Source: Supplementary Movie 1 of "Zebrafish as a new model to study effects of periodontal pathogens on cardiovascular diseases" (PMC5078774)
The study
The authors inject the oral bacterium Porphyromonas gingivalis into the bloodstream (common cardinal vein) of zebrafish larvae at 30 hours post-fertilization, and study systemic infection and the bacterial proteases called gingipains.

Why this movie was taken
It is part of the live imaging of where injected bacteria go, here in the heart region of an anaesthetised larva mounted in agarose. Red: kdrl:memRFP, a membrane marker of endothelial cells. Green: wild-type P. gingivalis W83 labelled with fluorescein. Single panel, red and green merged; probably light-sheet microscopy, as in the matching still figure. Scale bar 50 µm. No clock is printed; the frame interval and exact time after injection are not stated (the methods mention imaging at 2 h, the related figure 1 h).

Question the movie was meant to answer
Where are the labelled bacteria in the heart region of a living larva, and how do they behave relative to the tissue and the blood flow?

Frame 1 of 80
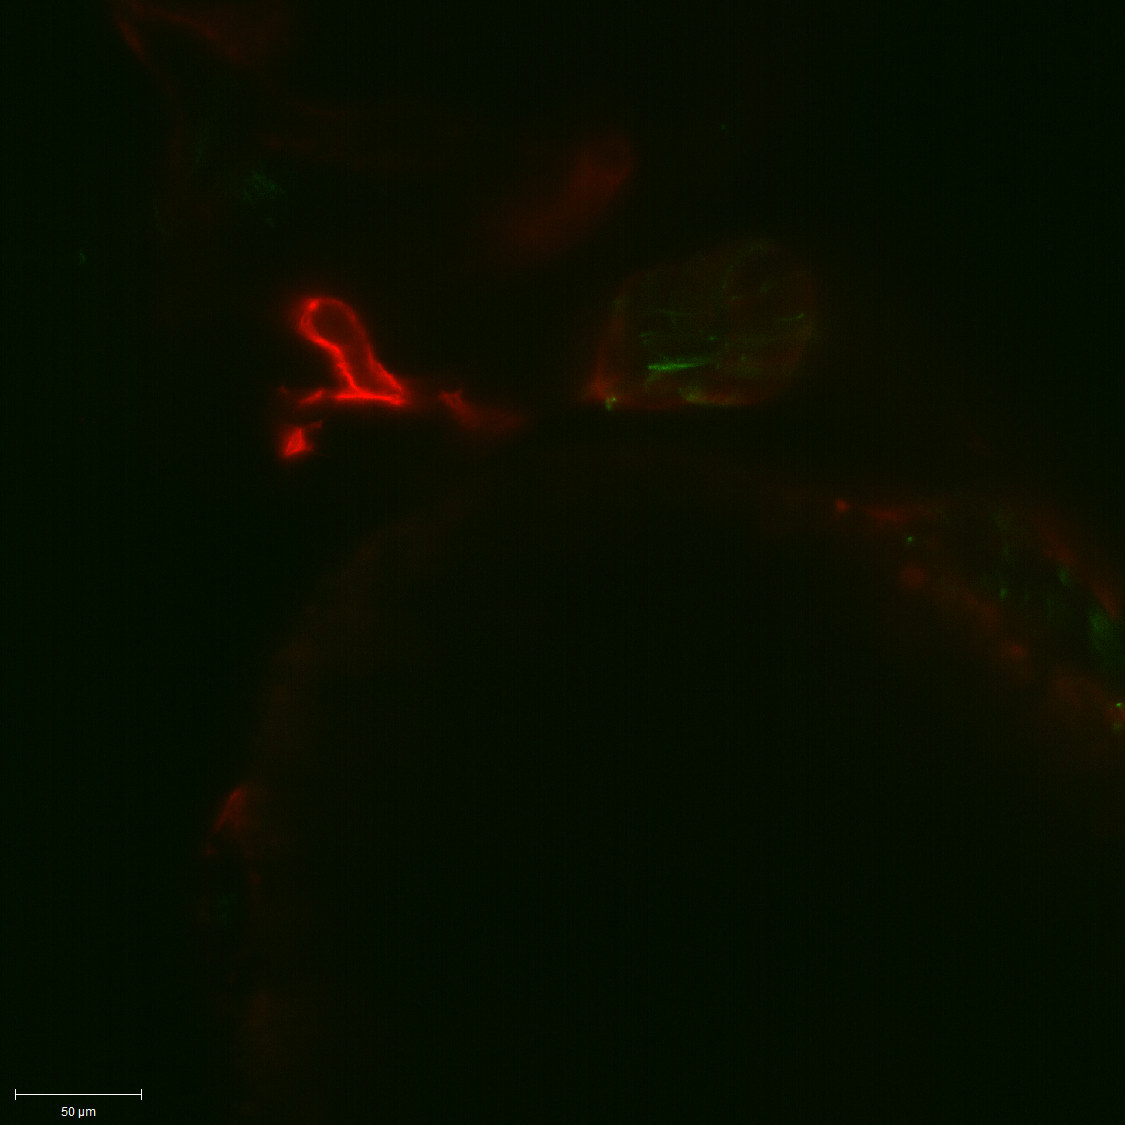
The larva's heart is carrying labelled P. gingivalis in its blood, and some bacteria appear to be lodged at the chamber wall. At this age the heart is a simple tube beginning to loop, with an inner endocardium that is continuous with the vessels and an outer contractile myocardium. Blood normally returns across the yolk through the common cardinal veins, the injection site, enters the atrium, and leaves through the ventricle to the arch arteries.

Here kdrl:memRFP faintly outlines one chamber, about 90 µm long, beside the large dark yolk. A small vessel near it is brightly labelled; I call that side the front, although the larva's axes are not marked. Whether this chamber is atrium or ventricle cannot be told from one optical section. Inside it, fluorescein appears as streaks up to about 25 µm long, far longer than a bacterium of roughly 1 µm. P. gingivalis is non-motile, so these are probably cells or small clumps swept along during the exposure by blood or by the moving wall. Compact spots at the chamber's lower corner and margin suggest bacteria held on or in the endocardium, though one frame cannot prove attachment. More signal lies in a channel along the yolk, probably the venous inflow.

The movie can test which bacteria circulate and which stay with the beating wall. Fluorescein marks position, not viability, and phagocytes are unlabelled, so uptake by them remains possible.

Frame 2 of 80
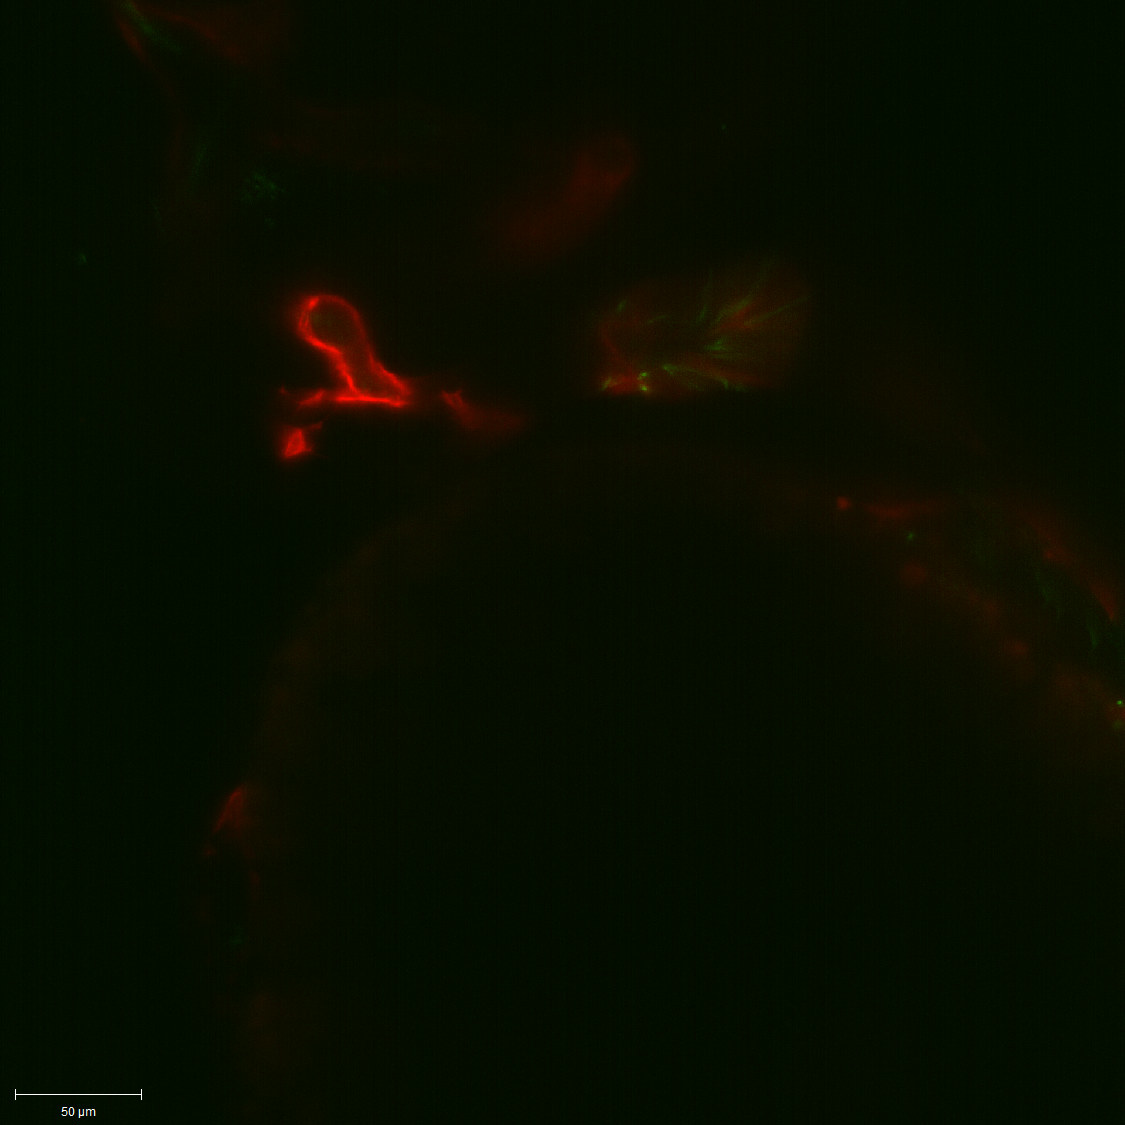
The heart wall is moving through its beat, and some bacteria probably ride with it. The chamber looks flatter and narrower, and its front lower corner is drawn inward and marked more strongly by kdrl:memRFP, while the bright vessel in front stays put. Cardiac motion therefore explains the change better than drift of the larva. Contraction is likely, but tissue sliding through the optical section could also change this outline.

The fluorescein streaks now fan out toward the chamber's rear. Some run beside similarly oriented membrane signal, which qualifies the first note: a streak may be a wall-bound bacterium smeared by the beat as well as one carried by blood. Compact spots remain near the front lower corner, including a pair about 13 µm farther inward, perhaps the earlier cluster carried by the wall.

In the channel along the yolk, a small spot keeps its place while nearby streaks change, suggesting retained bacteria beside moving ones.

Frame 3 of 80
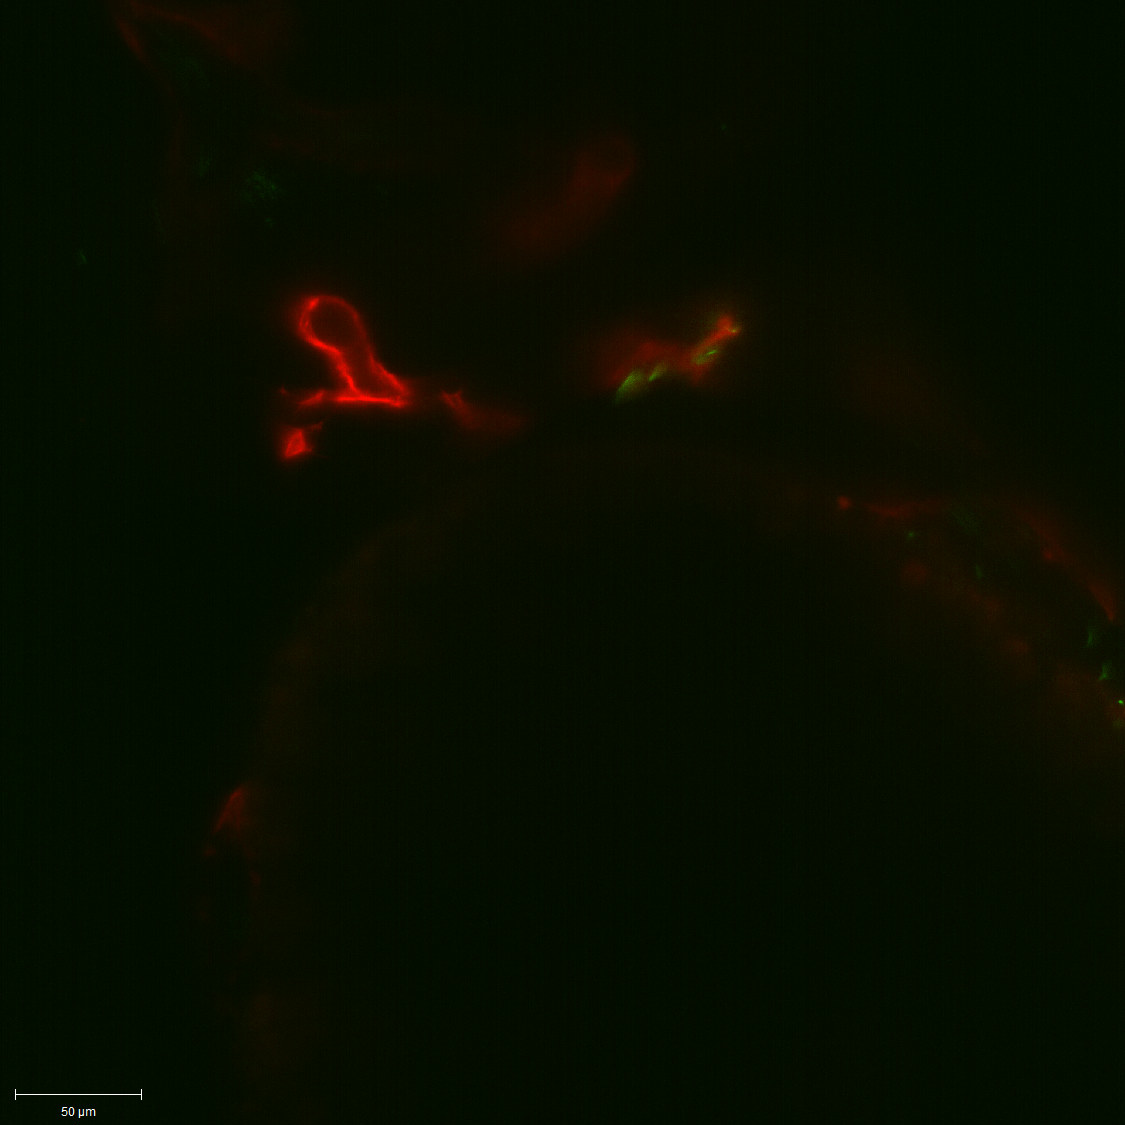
The chamber has now contracted and nearly emptied in this plane, and bacteria on its wall have folded up with it. Its endocardium has gone from an outline about 85 µm long to a bent band of roughly 55 to 60 µm with almost no visible lumen. The kdrl:memRFP signal is stronger there, probably because opposing endothelial membranes are crowded together. The vessel in front has not moved, so this is a heartbeat, which strengthens the contraction reading in the last note; the wall sliding through the section may still contribute.

As the chamber collapsed, a blurred patch of kdrl:memRFP brightened behind it, between the chamber and the yolk channel. It could be a neighbouring heart segment filling or being drawn toward the section, so the chamber in focus need not be the one that receives the venous blood.

The rear fan of fluorescein streaks is gone, while shorter patches line the band's lower edge and a small spot sits at its rear tip. Probably most of the fan belonged to the wall and has condensed with it, less smeared because the wall slows near full contraction, while bacteria free in the lumen left with the ejected blood. Bacteria trapped in residual blood would look similar.

In the yolk channel, the small retained spot still holds its place while fainter signal around it rearranges, so flow there has not dislodged it.

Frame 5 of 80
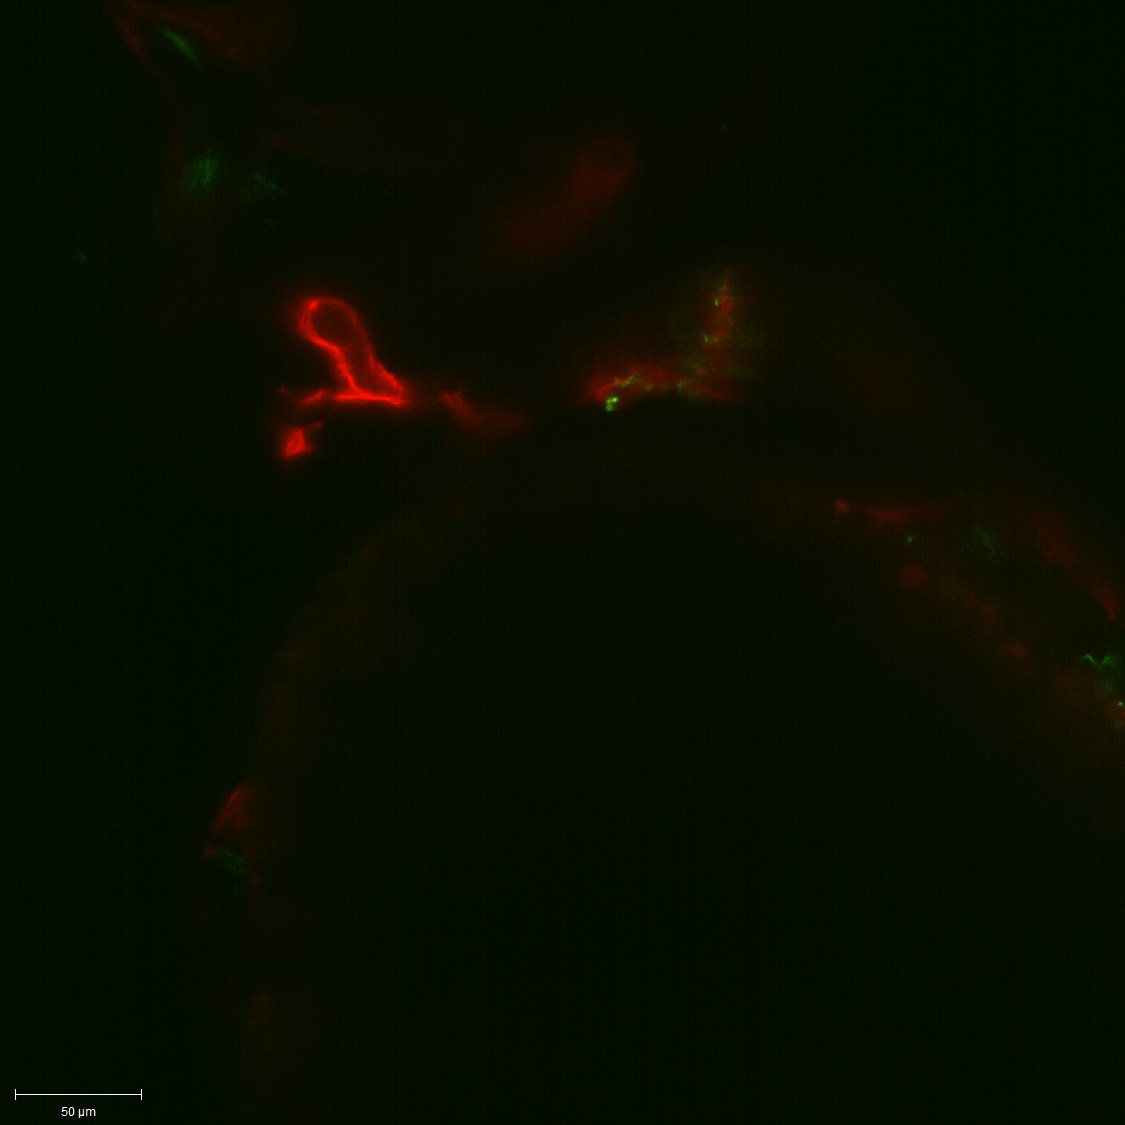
The bacteria lining the heart wall now look held by the endocardium rather than trapped in leftover blood. As the collapsed chamber slowed, the patches of the last note resolved into a row of compact fluorescein spots following the kdrl:memRFP-labelled wall, with a cluster about 5 µm across at its front end. That cluster is still sharp while the rear limb, now nearly upright, blurs and its bacteria smear sideways. The rear wall is probably starting to relax or being pulled by a neighbouring segment while the front stays almost still. Because wall and bacteria blur together, many of the earlier streaks were probably wall-bound cells. The spots may sit on the endothelium, inside it, or inside attached phagocytes.

Fluorescein has also strengthened as short streaks in vessels toward the head and beside the front of the yolk, consistent with pulsed blood carrying other bacteria. In the yolk channel, the small spot remains in place. With the frame interval unknown, these images may not sample a single beat.

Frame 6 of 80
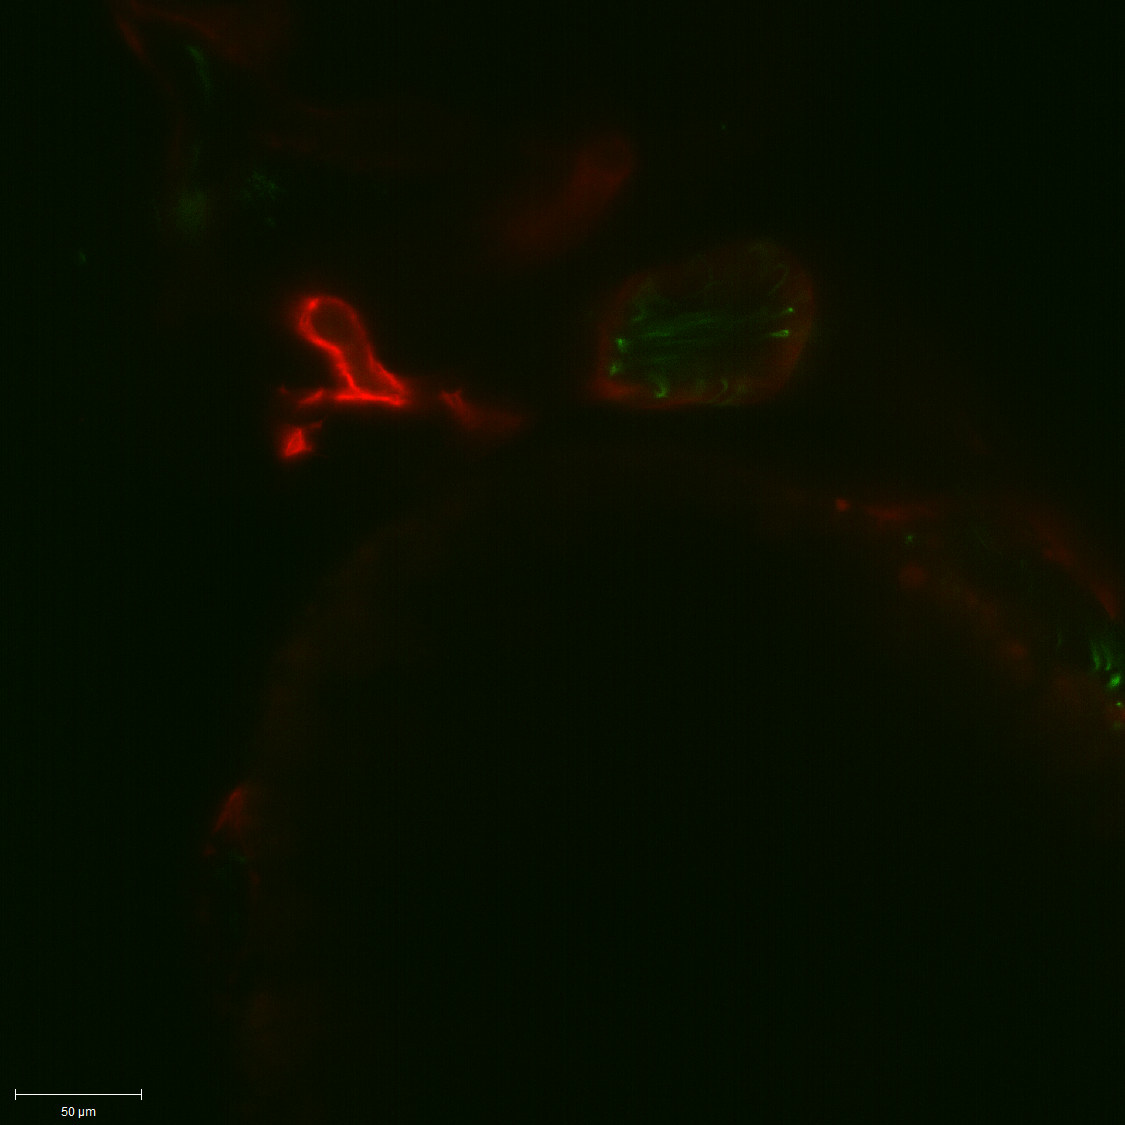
The chamber has refilled, and blood has probably brought bacteria into it. The bent, collapsed band has become a rounded sac about 90 by 65 µm with an open lumen. The kdrl:memRFP signal is fainter, probably because the endothelial membranes are spread out instead of crowded together, and the blurred patch behind the chamber has faded as this one opened.

Fluorescein now fills much of the lumen as streaks, some over 30 µm long, with a diffuse glow between them that the collapsed chamber lacked. That fits inflowing bacteria, many out of focus, although expansion could also smear wall-bound cells; the direction cannot be read from one exposure. Compact spots with tails lie just inside the outline at the front and rear. They do not simply reproduce the folded row of the last frame, and the front cluster is no longer evident at its corner, so these spots may be cells in blood, or retained cells carried to new places or out of the section. Curved streaks along the rear part of the lower wall follow the endocardium and are better candidates for retained bacteria.

The retained spot in the yolk channel stays put, while streaks farther back in that channel rearrange. In the vessel toward the head, the streaks have changed place again, as expected of circulating bacteria.

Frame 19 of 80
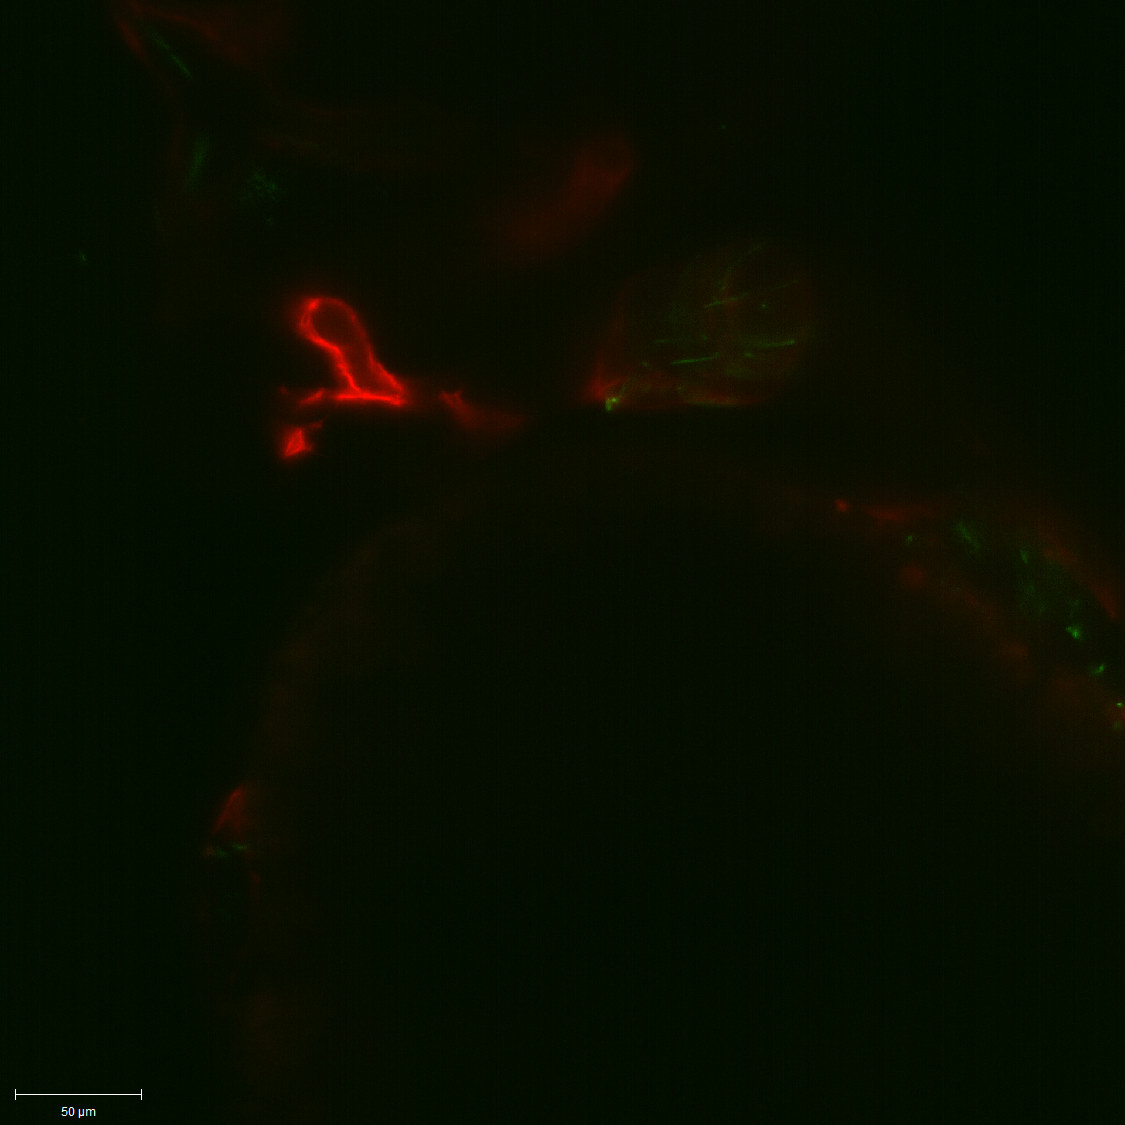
The heart keeps beating, and the same part of its lining keeps its bacteria through repeated filling and emptying. Each time the chamber collapses, about eight fluorescein spots return to nearly the same places along the kdrl:memRFP-labelled endocardium, with a cluster at its front lower corner. Bacteria loose in residual blood would be rearranged by each ejection, so this repeatability is better evidence for retention than any single beat. It still does not separate adhesion from uptake by endothelium or by attached phagocytes.

Here the chamber is completing its re-expansion. The cluster stays compact because that corner barely moves. The streaks of up to about 20 µm farther in differ from those in the last chamber caught at this stage, so many are probably carried by inflowing blood, with some wall-bound cells mixed in.

Bacteria have also passed through the brightly labelled vessel in front. While the chamber was folded, fluorescein streaks appeared at the end of that vessel nearest the heart and farther along it; they faded as the chamber reopened and are absent now. This suggests that blood reaches the vessel in pulses, probably ejected from the heart.

In the yolk channel, the small retained spot persists while brighter spots and streaks around it are redistributed, so bacteria still circulate there. No clear build-up on the heart wall or clearance from it is visible.

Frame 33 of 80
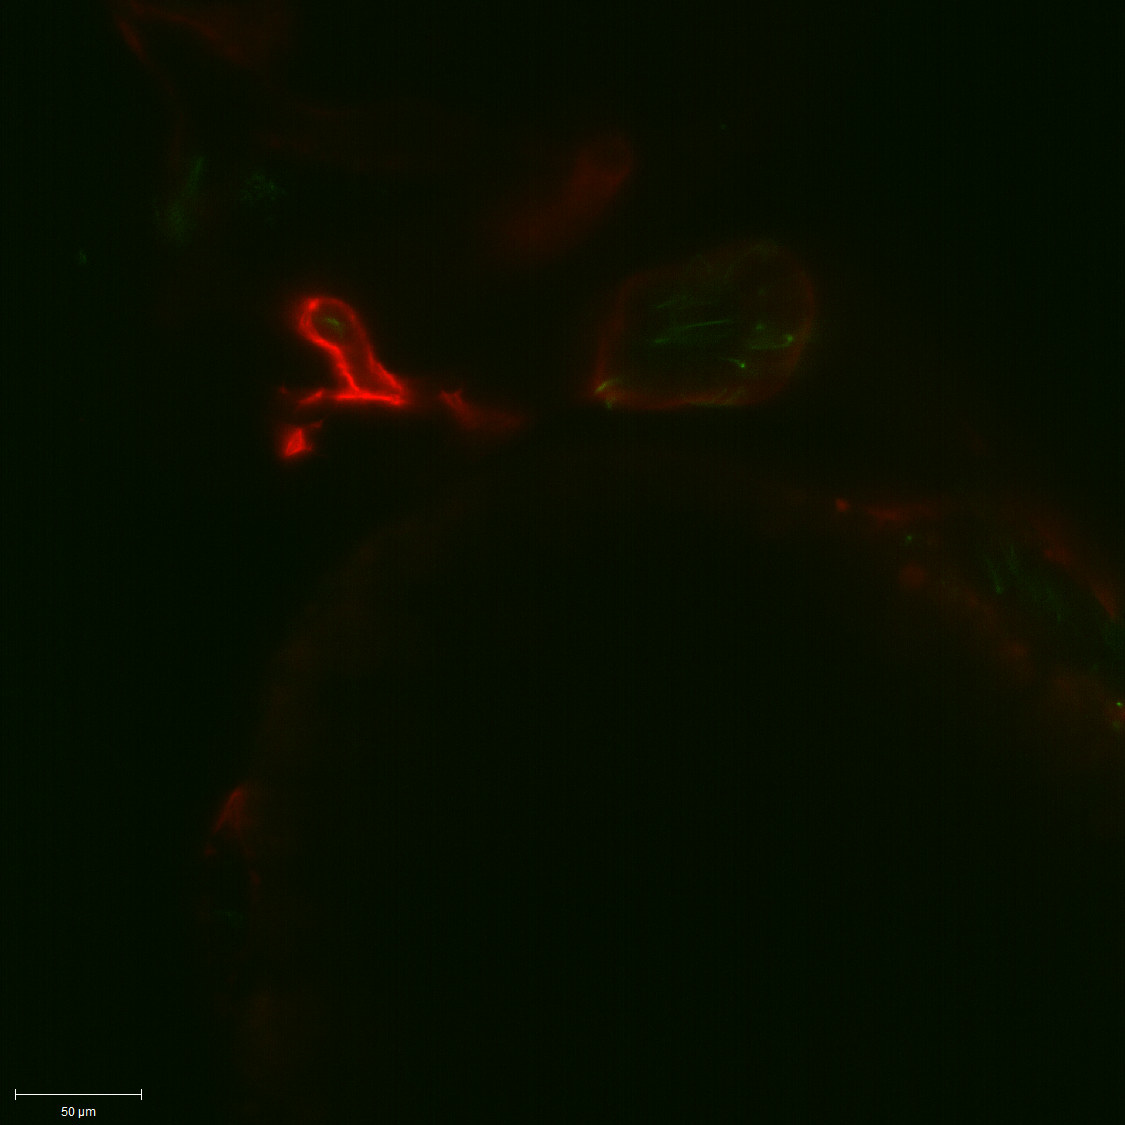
The endocardium still holds its bacteria after several more beats: at each full collapse the same set of about eight compact fluorescein spots has reappeared along the folded kdrl:memRFP-labelled wall. The chamber is filled again, about 85 µm long, with a rim sharp enough to suggest the wall has nearly stopped.

Inside this open chamber the picture is different. Two compact spots with forward-pointing tails lie toward the rear, one near a spot of the earlier filled chamber but the other more than 20 µm from either member of that pair. Long streaks cross the lumen at new positions as well. Most of these are therefore probably bacteria in the blood, changing with each filling, and they cannot be counted as held by the wall. Curved streaks along the rear part of the lower wall do resemble those seen in earlier filled chambers and fit retained cells.

A short fluorescein streak lies inside the brightly labelled vessel in front of the heart. Bacteria have passed through it more than once since the last note, including a bright group during a collapse about six frames ago, so the heart is probably supplying it repeatedly. In the yolk channel, the retained spot persists while the brighter clumps have given way to faint streaks. Circulating bacteria change; the wall-held population shows no clear gain or loss.

